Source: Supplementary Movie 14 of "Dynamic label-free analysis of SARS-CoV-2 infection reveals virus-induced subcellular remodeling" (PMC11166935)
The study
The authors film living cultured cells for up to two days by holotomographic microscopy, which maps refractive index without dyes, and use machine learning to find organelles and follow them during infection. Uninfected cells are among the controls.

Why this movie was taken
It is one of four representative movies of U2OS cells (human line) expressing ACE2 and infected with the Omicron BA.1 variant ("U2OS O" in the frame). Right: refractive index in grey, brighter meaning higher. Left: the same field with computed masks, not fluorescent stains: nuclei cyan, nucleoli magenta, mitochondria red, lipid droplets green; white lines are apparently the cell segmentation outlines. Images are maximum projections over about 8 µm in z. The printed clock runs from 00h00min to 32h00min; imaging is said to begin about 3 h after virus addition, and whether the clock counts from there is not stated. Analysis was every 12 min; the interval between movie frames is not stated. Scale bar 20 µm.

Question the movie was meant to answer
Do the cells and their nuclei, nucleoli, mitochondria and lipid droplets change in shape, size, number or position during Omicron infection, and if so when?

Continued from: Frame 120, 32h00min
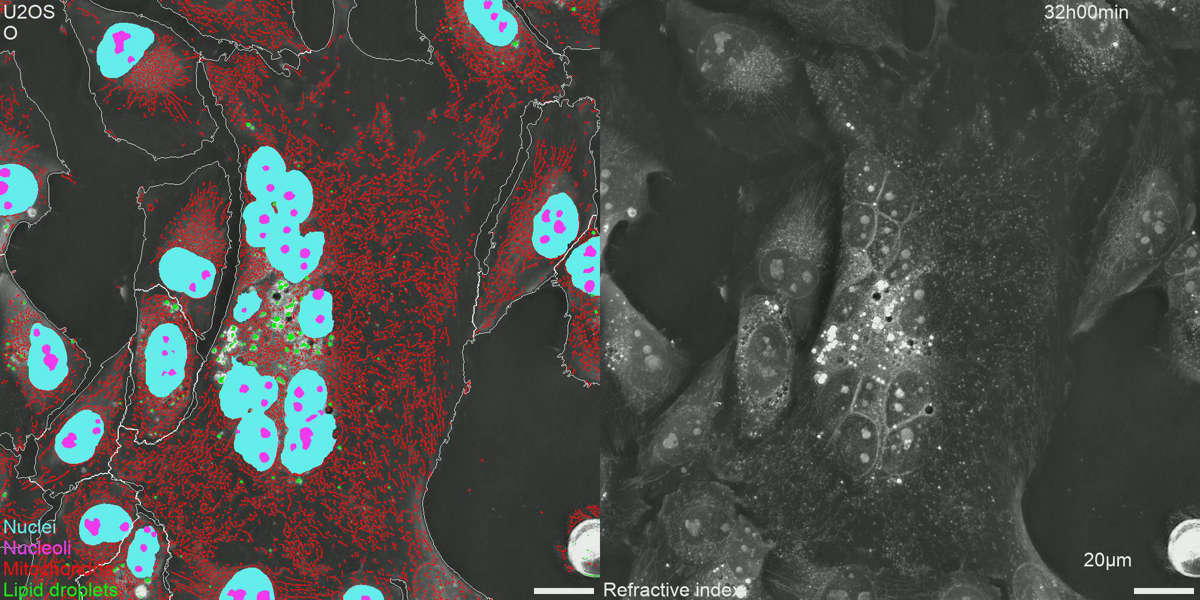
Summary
These ACE2-expressing cells begin as separate, crawling and dividing cells, and the movie ends with a large multinucleate sheet among single neighbours. Until about 10h30, actomyosin-driven protrusion and rear retraction, with occasional division, explain most changes. The first candidate fusion pairs two nuclei at 11h00–12h00, and they stay together. Further pairs apparently merge from about 15h00 to 19h00. Lipid droplets accumulate over the same hours. Neighbouring syncytia then very probably join, with six nuclei gathered around one granule and droplet pool by 21h00. More cells seem to be added through 30h00, giving roughly ten to twelve nuclei, packed but not united, by 32h00. From other work in the same cell line, spike and ACE2 cluster at contacts, often fuse the membranes within minutes, and leave nuclei clumped centrally (PMC8104966); microtubule motors probably gather them. The movie shows lost boundaries and nuclear convergence, but not spike or a membrane opening, and some lost boundaries later returned. Nearby single cells kept migrating and dividing, so the response was local.

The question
Partly answered. Cell size, shape and nuclear number per cell clearly change, from a candidate pair at 12h00 to clustered nuclei at 21h00 and a giant sheet at 32h00. Nuclei move together and flatten against one another. Lipid droplets increase as well as gather: their detected area in the field is about 27 µm² early on, climbs from about 16h00 to 140 µm² at 19h30 and stays near 130–165 µm². It stayed low in two uninfected control movies, rose more in another Omicron movie, and did not rise in a syncytin-1 movie with equally large syncytia, so fusion alone does not explain it. Synthesis and reduced breakdown are not separated, and cells entering the field add uncertainty. Nucleoli are unchanged until late, then modestly smaller and rounder in the sheet (about 8% of nuclear area against 11% in neighbours at 32h00); those in the syncytin-1 syncytium stayed larger and irregular. Mitochondrial masks show no shortening in the sheet. One field, without an infection marker, cannot establish population rates, link every change to virus, or give exact post-infection timing.

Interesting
First, nuclei encircle the droplet pool at 21h00, then form two clusters flanking it by 32h00, whereas droplets stay scattered around the packed nuclei of the syncytin-1 syncytium. Pooled centrosomes may organise the shared cytoplasm; the arrangement is clear, the mechanism a guess. Centrosome and microtubule labels, with dynein inhibition or nocodazole, would test it; a DGAT inhibitor, with a neutral-lipid dye, would test whether the droplets are newly made.

Second, single cells divide beside the syncytium at 21h30–24h00 and 28h00, while no mitosis is seen among its nuclei. Fusion may delay the cell cycle, or dividers may simply be uninfected. Confidence is low, given few divisions and limited observation time. A FUCCI cell-cycle reporter with a viral marker, and spike-only fusion controls, would separate these.

Third, low-index vacuoles appear in single cells by 10h30, beside paired nuclei by 14h00, and abundantly in a foamy, unfused neighbour at 32h00. They could be macropinosomes, swollen endolysosomes or infection-related compartments, but dark vacuoles also occur in uninfected and syncytin-1 cells, so they are not specific. Dextran uptake, LAMP1 and viral double-stranded RNA labelling would distinguish them.

